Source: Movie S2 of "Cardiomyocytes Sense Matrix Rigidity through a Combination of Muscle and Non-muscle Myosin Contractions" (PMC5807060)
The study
The authors plate freshly isolated neonatal rat cardiomyocytes on fibronectin-coated silicone (PDMS) nanopillars or flat gels of different stiffness, and ask how these cells sense the stiffness of their surroundings.

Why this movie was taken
It is part of the basic description of spreading on pillars of different stiffness. One untreated cardiomyocyte is on relatively stiff pillars (0.5 µm diameter, 1.3 µm high, 1 µm centre to centre; about 6 pN/nm). The grey image is bright field; the regular dot grid is the pillars. Arrows are pillar displacement vectors, calculated from images of quantum-dot-labelled pillars. The red/green colour code is not explained; the black line is presumably the cell outline. Imaging began after about 4 h of initial spreading, one frame per hour; for the analysis, frames between beats (diastole) were selected. Printed clock: 0 to 9 h. No scale bar.

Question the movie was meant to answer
Where and when does a spreading cardiomyocyte displace the pillars, and how does its outline change over the same hours?

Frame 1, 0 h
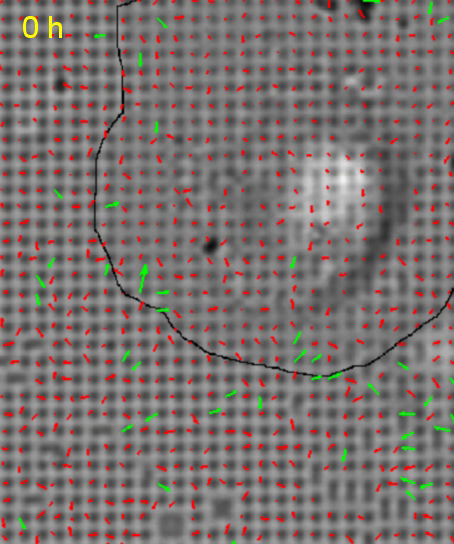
A cardiomyocyte spreading on fibronectin-coated pillars holds each pillar top through integrins, which adaptors such as talin and vinculin couple to actin. Myosin pulling on that actin bends the pillar, so at about 6 pN/nm its displacement reports local force. Heart muscle cells have two possible motors: non-muscle myosin, which in many cells drives edge traction, and sarcomeric myosin, which powers the beat. Choosing frames between beats should leave mostly the sustained, resting pull. The experiment asks where that pull builds up as the outline changes, on pillars stiff enough to resist strongly.

After about 4 h of attachment, the cell has already flattened into a broad, mostly rounded sheet covering at least 20 pillars in each direction, and part of it lies outside the field. A thick central mound, probably the nuclear region, is surrounded by cytoplasm thin enough for the pillar grid to show through. Sustained traction looks weak: vectors beneath the body are short and disordered, and pillars beyond the outline show equal or larger ones, which sets the measurement noise. The clearest exception is one pillar just inside the margin, displaced inward, as expected for an edge adhesion under tension, though a single pillar is thin evidence.

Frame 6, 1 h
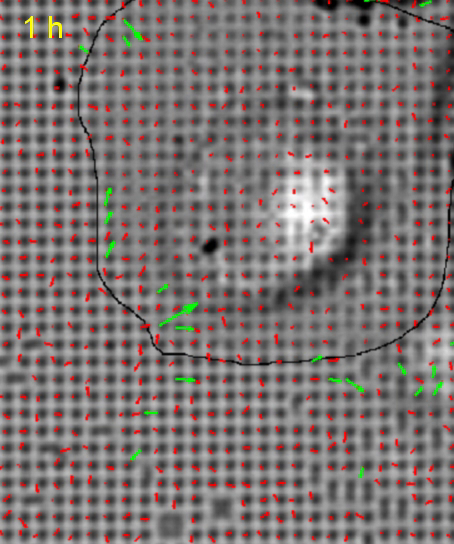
The cardiomyocyte is remodelling its edge and now pulls hardest on ground it has just covered. The lower corner pushed out by about 1.5 µm, and a pillar that lay just beyond the outline at 0 h now carries the largest vector, aimed into the cell. The pillar bent earlier, about two spacings behind it, has relaxed close to baseline. That suggests a new adhesion took up load soon after the edge reached the pillar, and it makes edge traction more credible than the single pillar did. A smaller inward vector appears at the opposite end of this side; between them, three marginal pillars lean mostly along the edge, perhaps loaded by a peripheral actin bundle.

The outline also advanced by roughly 1.5 to 2.5 µm on the upper flank of that side, while the far part of the bottom margin withdrew by just under 1 µm, so this is redistribution rather than uniform spreading. Pillars under the body still show only short, disordered displacements, so myofibrils there exert little detectable resting pull. The central mound shifted by about 2 µm; its sharper look is partly focus, because the pillars are sharper too.

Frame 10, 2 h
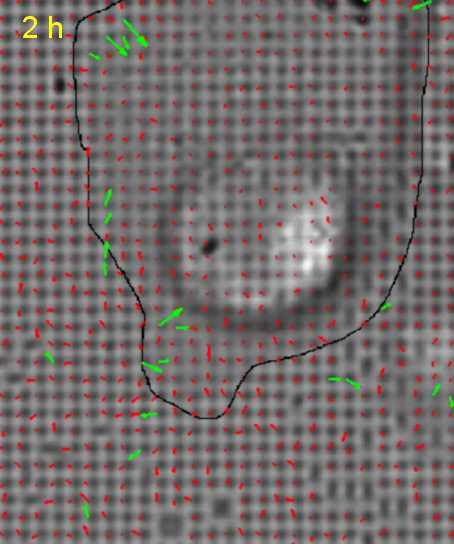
The cardiomyocyte is becoming less round in outline, pushing out at one place while withdrawing at others. A blunt lobe about 5 µm wide has advanced roughly 3 µm from the bottom margin, beside the corner that pulled hardest at 1 h, probably by local actin assembly. The far flank retreated by about 2 to 2.5 µm and the near edge above the lobe by about 1 µm. The thick central dome moved about 1.5 to 2 µm toward the bottom margin and is still tall and round, so the cell body probably shifted with the lobe and has not yet flattened.

Traction now concentrates at two corners. At the upper one, several neighbouring pillars lean inward together, more strongly than before, so the edge load there is now shared by a group of adhesions. At the lower one, the same pillar stays bent, but its displacement fell by about a third, while a pillar at the lobe's base became loaded. The lobe's tip shows no pull above background, so new adhesions there are probably still weakly coupled to myosin.

Pillars along the side between the corners remain tilted parallel to the edge, still consistent with a peripheral bundle, although the lowest now lies just outside the traced outline. Pillars under the centre stay quiet.

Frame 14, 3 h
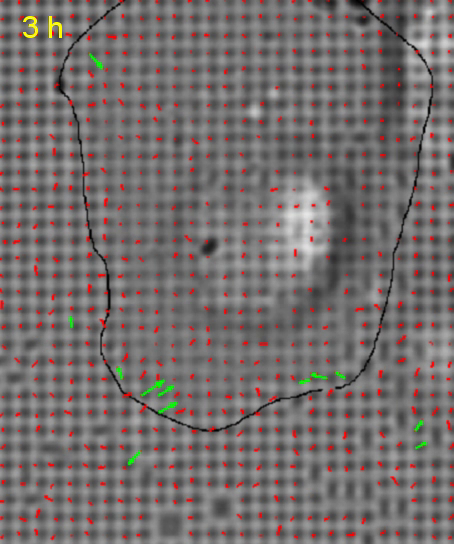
The cardiomyocyte has filled in the notches beside its lobe, turning the narrow protrusion into a broad front, and its traction has moved with the edge. The margin advanced by roughly 2 to 2.5 µm on either side of the lobe but by less than 1 µm at its tip. The upper end of the far flank withdrew by up to about 1.7 µm and its middle by about half a micrometre.

At the lower corner, the pillars bent at 2 h relaxed and three neighbours at or just beyond the old edge now lean inward together. This fits new adhesions loading as older ones unload. A second group leans inward at the newly filled opposite corner, though only about as much as background pillars. The lobe's tip remains quiet.

The upper corner made the same kind of shift: its two largest loads disappeared, while a weakly bent pillar nearer the edge now bends more. The edge-parallel tilts have mostly faded, so any peripheral bundle was transient. The central mound lost much of its relief while the pillars stayed equally sharp, probably because the cell body flattened; the pillars beneath still show little resting pull.

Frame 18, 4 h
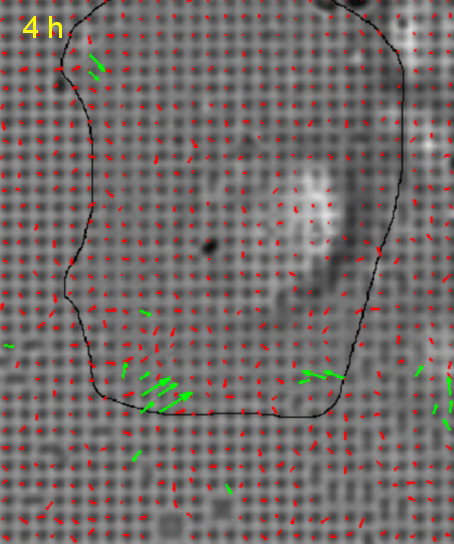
The cardiomyocyte is holding on to its lower corner adhesions and pulling harder on them, instead of passing load to new pillars as it did earlier. The pillars bent at the lower corner at 3 h are still bent. The displacement nearest the edge has roughly doubled, and about three neighbours have joined. This fits adhesions that stay attached and strengthen while more myosin-driven actin pulls on them, although the motor cannot be identified here.

The opposite lower corner also pulls harder, pointing inward toward the first. A few vectors outside the cell are nearly as large, so the shared direction is the better evidence. Between these corners the lobe withdrew by about 1 µm while its far side filled in, leaving a straight edge, perhaps under tension from an actin bundle.

The near flank pushed out a quiet bulge of about 2.5 µm below a concave stretch, while the far flank withdrew by 1 to 2 µm. Traction at the upper corner rose slightly, and the pillars under the centre remain quiet.

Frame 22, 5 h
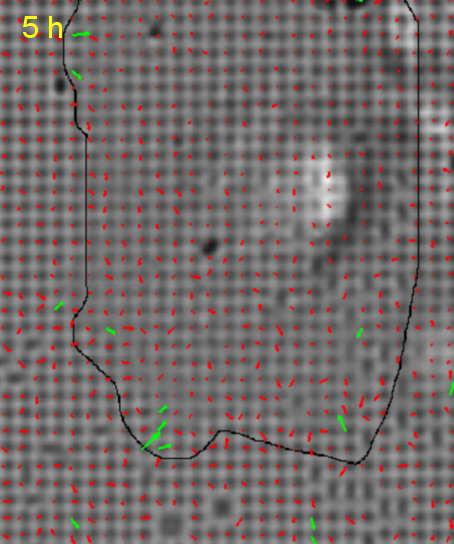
The cardiomyocyte has switched from reshaping to real spreading, and its main traction sites have moved outward with the edge. The far flank advanced by about 1 to 3 µm, the upper margins also moved out, and both lower corners pushed down by about 2.5 to 3 µm, so the cell covers roughly 15 to 20% more of the field than at 4 h. The margin between the corners advanced only 1 to 2 µm and is now notched. The near flank's bulge and the near side of the lower corner each drew back by about 1 µm.

The strong hold seen at 4 h was temporary: most pillars bent at the lower corner relaxed, and a smaller group about two spacings nearer the new edge now leans inward, on pillars that lay outside the cell an hour ago. The largest displacement fell by roughly a third, as expected if young adhesions replaced older ones before tension built up fully. Hourly frames cannot show whether release preceded advance. Traction at the opposite corner fell to one inward vector, only modestly larger than the largest background ones, and the upper corner's loads also shifted edgeward.

The central mound shrank, probably as the body flattened further; pillars beneath it remain quiet.

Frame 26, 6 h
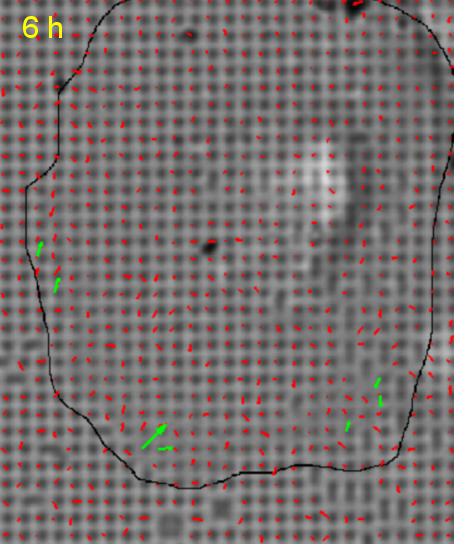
The cardiomyocyte is spreading on most sides while keeping its main lower-corner adhesion, and it now covers about a quarter more of the field than at 5 h. The near flank advanced by about 1.5 to 3.5 µm and the far flank by roughly 1 to 2 µm; the straight line traced at 5 h may exaggerate some of this. The bottom notch filled by nearly 3 µm.

At the lower corner, the most strongly bent pillar from 5 h is bent about a third more, although the edge has moved about 1.5 µm beyond it. An adhesion there probably matured in place, while two pillars behind it relaxed. So advance does not always require load to move outward.

At the upper corner, by contrast, inward pull disappeared and the margin withdrew past one formerly loaded pillar; the order is unresolved. Edge-parallel tilts reappeared along the newly extended near flank, perhaps from a re-formed actin bundle. The opposite lower corner has three modest displacements, but only one points inward; two neighbours lean mainly toward the bottom margin, beside smeared pillars, so they are weak evidence of pull. Central pillars remain quiet.

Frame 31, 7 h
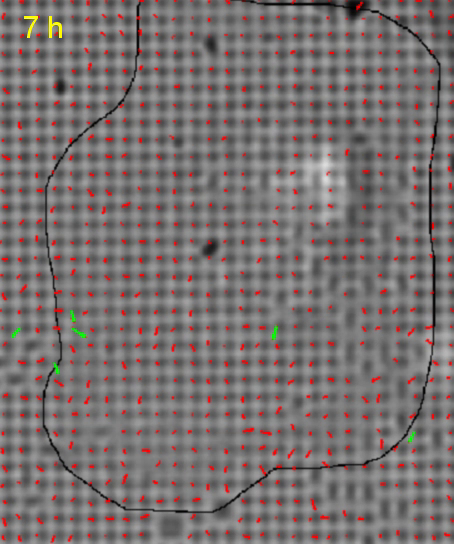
The cardiomyocyte has let go of its strongest hold while still spreading at that corner. The most strongly bent pillar at 6 h is back near baseline, now more than 3 µm inside a margin that advanced by about 1.5 to 2.5 µm. No comparable load has appeared nearer the new edge, so the young adhesions there are probably not yet under much myosin tension. Any maturation at 6 h was short-lived, and this release came without local retraction.

The upper corner withdrew by up to about 3 µm. Its inward pull had already vanished by 6 h, consistent with weakened anchorage there before most of the retreat. With gain at one end and loss at the other, the area covered has stopped growing.

The near flank withdrew by about 1 µm and lost its edge-parallel tilts, while two or three modest displacements appeared beside its concave stretch. One points clearly inward, but isolated vectors outside the cell and beneath its centre are nearly as large. The opposite lower corner also relaxed, leaving resting traction weak overall.

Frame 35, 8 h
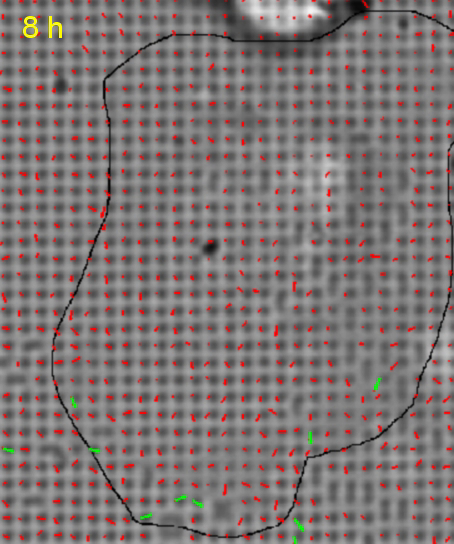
The cardiomyocyte is still moving its edge in opposite directions at once, and a few modest displacements have returned around its lower lobe. The bottom front advanced by about 1 to 2 µm and the lobe's far side by nearly 3 µm, while the near flank beside the lobe and the margin toward the opposite lower corner withdrew by about 1 to 1.5 µm.

Only some of the displaced pillars near this reshaped edge fit traction. One on the near margin leans inward, so an adhesion there may have become coupled to myosin. The two just behind the front tilt mostly along it, and those at the notch beside the lobe and near the opposite corner lean toward the margin rather than into the cell. Vectors outside the cell are just as large.

The displacements beside the near flank's concave stretch relaxed. Above them, the flank withdrew by up to 3.5 µm from pillars that showed no clear load at 7 h, again consistent with weak anchorage. The upper corner re-extended by about 1.5 µm, and the far flank advanced by about 1 µm. A rounded body, perhaps another cell, makes the upper margin uncertain. Central pillars stay quiet.

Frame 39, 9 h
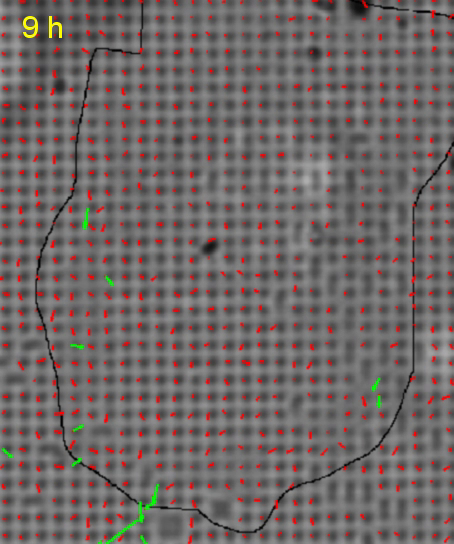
The cardiomyocyte has re-extended its near flank while the far flank withdrew by about 2 µm, so at this stage it is redistributing its edge with little net growth. The near flank advanced by roughly 2 to 3 µm over the stretch lost before 8 h, so weak anchorage there did not prevent renewed protrusion, probably driven by actin assembly. A loose row of displaced pillars now lies 1 to 4 µm behind this edge: one is bent strongly but mostly along it, while the weaker ones lean across it or obliquely inward, suggesting patchy myosin loading of young adhesions.

The lobe narrowed by about 1 µm on both sides, and the notch beside it filled. The largest vectors meet at its near corner, but they point out of the cell, beside merged pillars, so pillar damage or mistracking explains them better than traction. At the opposite corner, two neighbouring pillars are displaced exactly as at 6 h, mainly toward the bottom margin. Their return in the same direction beside smeared pillars fits a local measurement bias at least as well as renewed pull.

The rounded body has left its place, so it was probably loosely attached; a broad shadow now lies outside the near flank's upper end and may be the same body. The upper margin remains uncertain. Central pillars stay quiet.

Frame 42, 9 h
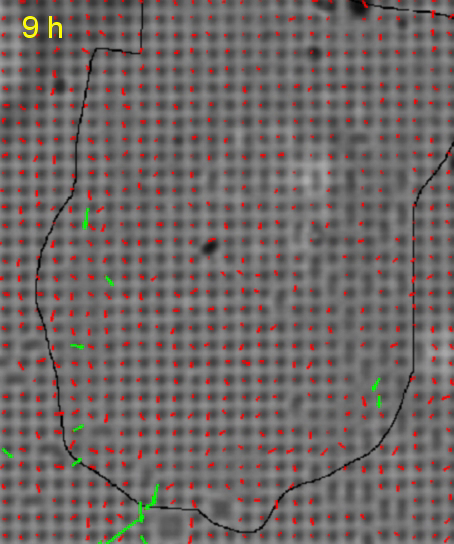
The cardiomyocyte has not been sampled again: the clock still reads 9 h, and the outline, pillars and vectors are the same, so this is the last time point held on screen. It says nothing about whether the adhesions bent at 9 h kept their load. Several smeared or merged pillars toward the opposite corner carry no vector, so some of the quiet there may be missing measurement.

Over the whole series, the cell changed little in covered area until 4 h, spread by about half over the next two hours, and then held that area while its edges kept moving. Resting traction was sparse, mostly near the margin, and moved between corners as the edge advanced and withdrew; its clearest groups came before or during the spreading, not after it. That pattern fits adhesions turning over under local actomyosin pull, with little sustained load detected beneath the centre. The movie cannot say which myosin produced it.

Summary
A spreading cardiomyocyte grips pillar tops through integrin adhesions linked to actin; myosin tension on that actin bends the pillars. From 0 to 4 h this cell mostly reshaped itself: the area visible in the field hardly changed, while a narrow protrusion at 2 h became a broad bottom front by 3 h. At 1 h and again at 3 h, inward load appeared on pillars at or just beyond the previous edge. At 4 h the lower-corner adhesions held and pulled harder. Between 4 and 6 h the visible area grew by about half. Most loaded pillars relaxed at 5 h and a smaller group nearer the edge bent; one of them strengthened by 6 h, then released by 7 h as the margin still advanced. Afterwards area stayed level and traction weak, while the near flank retreated by 8 h and re-extended by 9 h. Overall, the bottom front gained about 9 µm and the central mound faded while the pillars stayed equally sharp, so the body probably flattened. Adhesion turnover under local actomyosin pull probably explains the shifting load; the motor remains unidentified.

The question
The movie answers this partly. Sustained displacement is sparse and lies mainly within a few micrometres of the margin, especially at corners; beneath the centre it is no larger than outside the cell. The lower corner shows it best: one strong inward vector at 1 h, grouped vectors at 3 h, strengthening at 4 h, relocation at 5 h and one stronger pillar at 6 h. The clearest groups therefore came before the main gain in area or as it began, and little traction accompanied the later plateau. The outline changes from rounded at 0 h to bottom-extended, with opposite flanks advancing and withdrawing up to 9 h. Late traction (7 to 9 h) is hard to separate from noise: the largest vectors at 9 h point out of the cell beside merged pillars. Hourly sampling, one cell, a cropped field, a hand-drawn-looking outline and an uncertain upper margin hide the order of release and advance. Beating forces are excluded.

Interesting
1. The lower corner advanced while its strongest adhesion released (6 to 7 h). Protrusion may not need sustained local traction, or the adhesion may be lost as the front passes. Rising pull could itself come before loss: in other cells, microtubule-driven disassembly of a focal adhesion is preceded by a local rise in traction [PMC11217342]. I am moderately sure of the release, unsure of the cause. Minute-scale imaging of paxillin and microtubules with pillar tracking would test it.

2. Pillars along the near flank leaned parallel to the edge at 1 to 2 h and again at 6 h. A transient peripheral actin bundle could pull its end adhesions, but drift or noise could mimic this. My confidence is low. Live actin imaging with cutting of the bundle, plus cell-free controls, would test it.

3. Pillars beneath the flattening centre stayed quiet. Myofibrils there may bear little resting tension, couple poorly to the pillars, or balance forces internally. I am fairly sure of the low displacement, but not of its cause. Labelling α-actinin and both myosins, comparing systole with diastole and inhibiting each motor separately would distinguish these.

